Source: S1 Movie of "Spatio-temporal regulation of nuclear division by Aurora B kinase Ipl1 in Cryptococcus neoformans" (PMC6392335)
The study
The authors use live-cell imaging, conditional mutants and computer simulations to study nuclear division in this human fungal pathogen, and what Ipl1 does in it.

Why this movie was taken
To follow Ipl1 and the nucleus together in live cells. The strain (CNNV112) is the paper's wild-type reference for this experiment, grown in permissive (galactose) conditions, so that mCherry-Ipl1 is expressed from the GAL7 promoter. Green is GFP-tagged PCNA, a nuclear protein used to mark the nucleus; its distribution also serves as a readout of the state of the nuclear envelope. Red is mCherry-Ipl1. Single panel, two colours merged, confocal microscopy. The printed clock runs from 0 to 55 min over 56 frames, about 1 min per frame; the caption instead says one image every 120 s, so the true interval is unsure. Scale bar 5 µm.

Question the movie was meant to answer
Where are Ipl1 and PCNA in the cell over time, and does the distribution of either change as the cell buds and divides?

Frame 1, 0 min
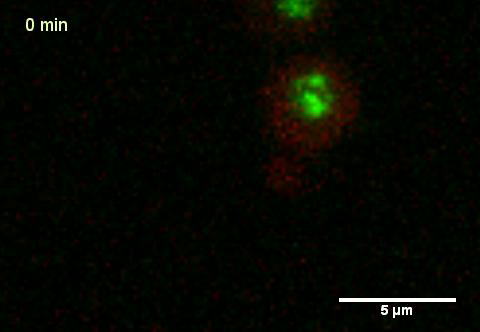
The cell is a budded *Cryptococcus neoformans* yeast, probably in S phase, with its nucleus intact and still in the mother. PCNA is the sliding clamp that holds DNA polymerase on its template. Here it is confined to a nucleus about 2 µm across and gathered into bright patches, the pattern expected when clamps load at clustered replication sites, although uneven chromatin or an excluded nucleolus could contribute. The lack of PCNA signal in the cytoplasm indicates that the nuclear envelope is holding it in.

mCherry-Ipl1 is spread faintly through the mother cytoplasm and already fills the small bud, so the two share cytoplasm. It forms no focus on the nucleus, though strong PCNA signal could hide a weak nuclear pool. Ipl1 is the Aurora B kinase, which in other yeasts destabilises faulty kinetochore–microtubule attachments and later acts on the spindle. Its level here reflects the GAL7 promoter, so its location tells us more than its brightness.

In earlier work on this fungus, the nucleus moves into the bud before dividing, and the envelope opens partially in mitosis. The movie therefore tests whether Ipl1 enters the nucleus as PCNA escapes, and whether both return to their starting compartments after division.

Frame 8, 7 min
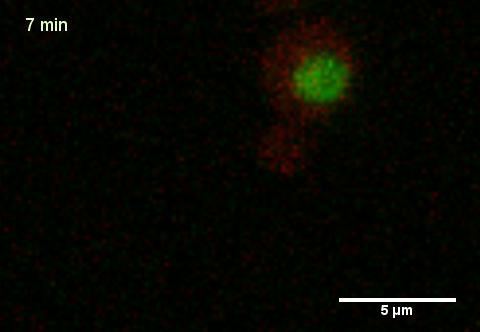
The cell has probably finished S phase and entered G2. PCNA's bright patches lie near the nuclear edge at 1 min, fade at 2–3 min and are gone by 4 min, leaving an almost even, finely grained signal. Total PCNA signal in the cell stays constant meanwhile, so PCNA spreads out and is not lost. This is expected when the last replication forks finish and the clamps are unloaded into the nucleoplasm (in budding yeast, by the Elg1 complex [PMC4956615]), and it strengthens the earlier reading of the patches as replication sites. The bud nearly vanishes at 2 min, so the focal plane shifted just as the patches faded, but the patches stay away after the bud returns to view at 3 min.

The nucleus now measures about 2.1–2.2 µm across, only slightly more than the 1.9 µm at the start. It may have grown a little, or freed PCNA may simply be filling nucleoplasm that was dim before. PCNA's edge stays sharp and the cytoplasm stays dark, so the envelope still retains it: this is redistribution within the nucleus, not mitotic leakage.

Ipl1 remains diffuse in mother and bud, with no convincing nuclear focus. The nucleus sits to one side of the mother and has not entered the bud.

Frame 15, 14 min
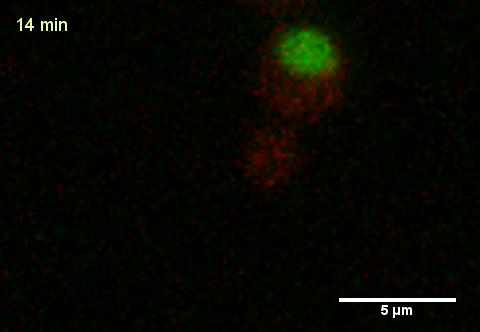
The cell appears still to be in G2, with its nucleus changing shape and position inside the mother but not yet on its way to the bud. The nucleus stretches briefly at 8 min, rounds up by 9 min, then shifts from about 10 min to the mother's far pole, ending about 4.7 µm from the bud centre, up from about 3.3 µm. Microtubules pushing or pulling on the envelope probably deform and move it. In earlier work on this fungus, dispersed microtubule-organizing centres cluster before mitosis [PMC6034078] and a dynein patch at the daughter cortex is thought to pull the nucleus in [PMC11142667]; neither is labelled here. A tumbling nucleus could also explain the one-frame stretch.

The bud swells from about 2.2 to 2.5 µm, so growth continues. PCNA stays even and sharply bounded: its barrier holds, and no replication patches return. Ipl1 remains cytoplasmic; its shift to the neck side of the mother reflects cytoplasm filling the space the nucleus vacated, not kinase recruitment.

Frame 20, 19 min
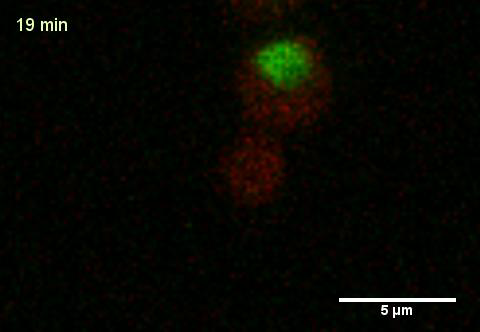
The cell is still premitotic, probably in G2, and its nucleus keeps moving and deforming without committing to the bud. At 16 min the nucleus pushes out a blunt point toward the neck. It is round again by 17 min, nearer the mother's centre and about 4.3 µm from the bud centre, but by 19 min it has drifted back to about 4.7 µm, with a tapered side facing away from the bud axis. Such brief, changing distortions suggest that microtubules load the envelope at shifting sites, as would be expected before the organizing centres exert one sustained pull; tumbling could contribute.

PCNA stays sharply bounded even while the nucleus deforms, so the envelope bends without leaking. Ipl1 surrounds the nucleus when it is central, and its signal over the nucleus is only about 65–77% of that in the mother cytoplasm, so the kinase appears partly excluded. It shows no lasting nuclear or neck focus. The bud, now about 2.8 µm across, keeps growing, so cytoplasm and Ipl1 are still being delivered to it ahead of the nucleus.

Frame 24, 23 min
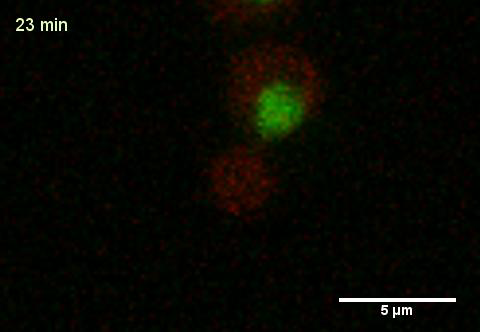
The nucleus has now made its first large move toward the bud, probably the start of the premitotic migration seen in earlier work on this fungus. It wanders across the mother from 20 to 22 min, staying about 4.2–4.5 µm from the bud centre, then jumps to about 3.4 µm within the single frame to 23 min. It now lies against the neck side of the mother, its leading end slightly tapered toward the neck. A sudden, directed step with a drawn-out front suggests a stronger pull from the bud side, probably dynein acting on microtubules from clustering organizing centres. A single frame cannot exclude another excursion like the one at 16 min, though this one carries the whole nucleus.

PCNA remains sharply bounded and absent from the cytoplasm, so the envelope still holds it. Ipl1 fills the space the nucleus left. Over the nucleus, Ipl1 signal rises to nearly 90% of the cytoplasmic level, from about 50–75% at 20–22 min. This may be the first sign of entry, but similar values occurred before 10 min, and no focus has formed. The bud, close to 3 µm across, has grown little.

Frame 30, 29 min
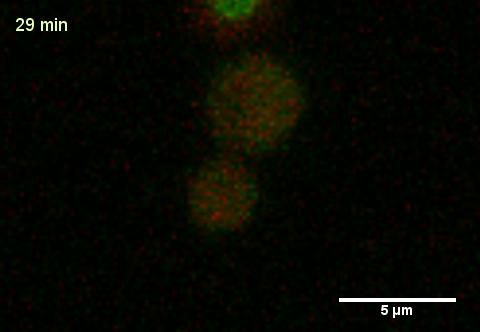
The cell has entered mitosis: its nuclear barrier fails as the nucleus reaches the neck, and Ipl1 gathers in the bud. At 24 min the remaining PCNA-filled nucleus is smaller and dimmer. PCNA already fills the bud evenly, at the level it keeps through mitosis, while the mother cytoplasm has gained little, so the envelope may open first at its bud-facing end. By 25 min PCNA is equal in both compartments, and total PCNA is nearly conserved, which argues against bleaching. PCNA escape cannot tell partial opening from complete breakdown.

At 24 min Ipl1 over the remaining nucleus also nearly matches the mother cytoplasm, so the kinase probably enters as PCNA leaves, as reported for this fungus [PMC11774493]. An Ipl1 focus appears in the bud at 24 min and is strong at 25–26 min, probably at kinetochores or a short spindle pulled ahead of the nucleoplasm; this supports 23 min as the start of committed migration. At 27 min the signal stretches toward the neck, and at 28 min a weak trace spans it. This fits earlier findings of Ipl1 at kinetochores, then on the anaphase spindle [PMC11774493], and the study's histone-labelled wild-type cell, whose chromatin divides in the bud before one half returns to the mother. Neither spindle nor chromosomes are labelled here. By 29 min Ipl1 is diffuse, while PCNA has not yet been reimported.

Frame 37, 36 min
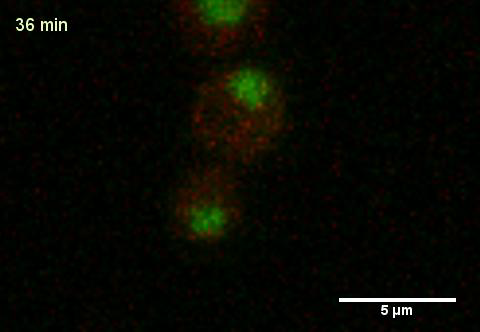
The cell has completed nuclear division and is rebuilding two import-competent nuclei, one in the mother and one in the bud. PCNA stays dispersed through 30 min, gathers faintly in both compartments at 31 min and forms two clear nuclei at 32 min. It then rises in both at matching rates while draining from the cytoplasm, so that by 36 min most of the escaped PCNA is back but import is still under way. Resealed envelopes with working nuclear pores would produce this concentration. The near-simultaneous recovery suggests that one mitotic-exit signal, probably falling Cdk activity, acts on both nuclei through their still-recent shared cytoplasm. PCNA was fully dispersed for about 6–7 min by the printed clock, or twice that if frames are 120 s apart.

Two separated nuclei support the earlier reading of the Ipl1 stretch at 27 min as anaphase. They measure about 1.5 µm in the mother and 1.3 µm in the bud, smaller than the G2 nucleus, and the mother's shifts from one flank toward the pole away from the neck. PCNA shows no convincing replication patches, consistent with early G1.

Ipl1 remains diffuse. It is sparser over the bud's nucleus than around it, but from 33 min is about as bright over the mother's nucleus as in the cytoplasm, perhaps because blur from cytoplasm above and below matters more for so small a nucleus. It forms no lasting neck focus; cytokinesis cannot be judged.

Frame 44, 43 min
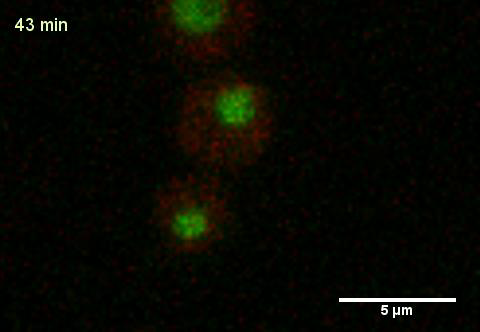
The cell finishes refilling its two nuclei and settles into early G1-like interphase, with no sign of a new cycle starting. PCNA keeps rising in both nuclei until about 41 min, while the cytoplasmic signal falls to a low plateau by 40–41 min. Import therefore takes about 9–10 min by the clock from the first clear nuclei, and the sharp boundaries at 43 min show that the resealed envelopes are holding.

The mother's nucleus, uneven in outline at 36 min, becomes round and moves a little inward from the pole. The two nuclei stay about 5.3–5.9 µm apart, which suggests that anaphase forces have ended and only small cytoplasmic or microtubule-driven shifts remain. Neither nucleus expands: the mother's stays near 1.5 µm and the daughter's near 1.3 µm, so import concentrates PCNA without visible swelling. The daughter cell holds at about 3.1 µm, so its growth has also nearly stopped. PCNA's fine grain is no stronger than noise, so it does not show renewed replication.

Ipl1 remains diffuse in both cytoplasms. It is not consistently sparser over the small new nuclei, unlike over the late-G2 nucleus, though blur from surrounding cytoplasm could account for this. It forms no lasting neck focus, and the dim gap between mother and bud cannot show whether they have separated, since a narrow neck holds little cytoplasm. No new bud is visible.

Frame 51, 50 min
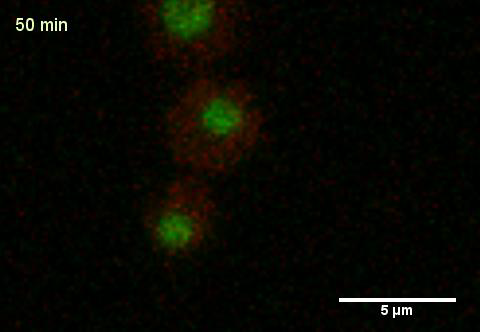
The cell stays in early G1-like interphase, with no sign of a second cycle. Both nuclei keep PCNA concentrated and sharply bounded from 43 to 50 min, so envelope integrity has now held for about 18 min by the clock since two nuclei became clear, and about 10 min since import finished. PCNA dims by somewhat under a fifth in both nuclei, but it does not rise in the cytoplasm, and the neighbouring cell's nucleus dims too, so this probably reflects bleaching or focus, not leakage.

Neither nucleus grows: the daughter's stays near 1.3 µm and rests toward the pole away from the neck. The two nuclei lie about 5.0–5.5 µm apart. The mother's nucleus slips toward the centre of its cell at 45–46 min, then back outward a little, and the whole pair drifts together, so no spindle-like force is separating them. PCNA forms no lasting replication patches.

Ipl1 stays diffuse, with no consistent deficit over the small nuclei and no focus at the neck. Mother and daughter remain adjacent, and whether cytokinesis is complete is still unresolved.

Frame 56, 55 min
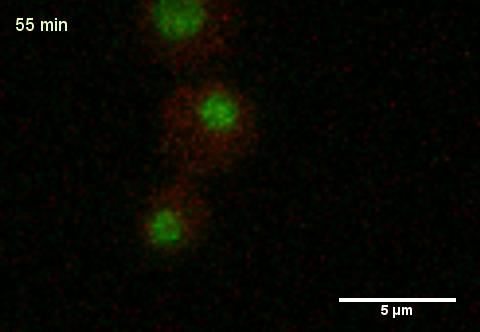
The cell remains in early G1-like interphase to the end of the movie, with nothing to suggest a new cycle. PCNA stays concentrated and sharply bounded in both nuclei, so the envelopes have held for about 15 min by the clock since PCNA finished clearing from the cytoplasm. PCNA forms no lasting patches that would indicate replication. The two nuclei keep their sizes, about 1.5 µm in the mother and 1.3–1.4 µm in the daughter, and stay 5.2–5.5 µm apart, showing no sustained movement.

Ipl1 remains diffuse in both cells. Faint signal bridges the neck region in some frames, most clearly at 51 min, but it is near noise and could be blur between touching cells, so cytokinesis remains unresolved.

Over the movie, Ipl1 forms a transient focus as PCNA escapes, then disperses before PCNA is reimported. That timing fits a mitosis-specific role for the kinase, but does not show that Ipl1 causes the envelope to open.

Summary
The cell keeps PCNA inside its nucleus and Ipl1 largely in the cytoplasm, then lets both change compartment for a short mitosis. At 0–1 min the budded mother's PCNA forms patches, probably clamps at late replication sites; by 4 min it is even, with no loss of total signal, as expected on entry to G2. From 8 to 22 min the nucleus deforms and wanders within the mother while the bud grows, probably under microtubule forces. At 23 min it jumps toward the neck.

At 24 min PCNA begins to escape and Ipl1 forms a focus in the bud, strong at 25–26 min, stretched toward the neck at 27 min and faintly spanning it at 28 min, consistent with anaphase. Ipl1 is diffuse by 29 min. PCNA regathers from 31 min into two nuclei, clear at 32 min, one each in mother and daughter. Import continues to about 41 min, and both nuclei retain PCNA to 55 min without renewed patches, consistent with G1. Durations double if frames are 120 s apart.

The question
The movie answers this clearly for PCNA and partly for Ipl1. PCNA is nuclear before mitosis (0–23 min), escapes at 24 min, fills mother and bud at 25–30 min, and returns to two nuclei from 31 min, with the cytoplasm cleared by 40–41 min. Ipl1 is diffuse in mother and bud cytoplasm and weaker over the late-G2 nucleus. Over the nucleus it comes close to the cytoplasmic level at 23–24 min, as PCNA leaves; it concentrates in the bud at 24–27 min and is diffuse again by 29 min.

The focus is probably at kinetochores or the spindle, where Ipl1 has been found in this fungus [PMC11774493], but neither is labelled here. Blur prevents a firm reading of Ipl1 within the small G1 nuclei, and GAL7 expression may not match native levels. This single cell shows coincidence with envelope opening, not cause, and leaves cytokinesis unresolved.

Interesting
1. PCNA patches dissolve at 1–4 min, when the bud is already nearly half the mother's diameter, about 20 clock minutes before PCNA escapes. Replication may therefore end well after budding begins, leaving a measurable G2. Confidence is moderate, because focus also shifted at 2 min; EdU labelling or hydroxyurea arrest alongside GFP-PCNA could test this.

2. The nucleus moves to the mother's far pole (10–14 min) and makes a brief excursion toward the neck (16 min) before its 23 min jump. Pulling may be unbalanced until organizing centres finish clustering, or until dynein gathers at the bud cortex, which is thought to pull the nucleus in [PMC11142667]. The bud is already 0.6–0.7 of the mother's diameter, beyond the 0.4 index at which kinetochores cluster in earlier work [PMC6034078], which leaves room for the second idea. The movement is clear, its cause uncertain; tubulin, dynein and organizing-centre markers, nocodazole and dynein mutants would test it.

3. PCNA fills the bud at 24 min, already at its mitotic level, while the mother's cytoplasm has gained only about a quarter to two fifths of its share, so the envelope may open first at its leading end. The even fill, out to the bud's far end, argues against an out-of-focus nucleus lying in the bud. Confidence is still only moderate, because this is one frame. Faster three-dimensional imaging with nucleoporin and envelope markers would decide.

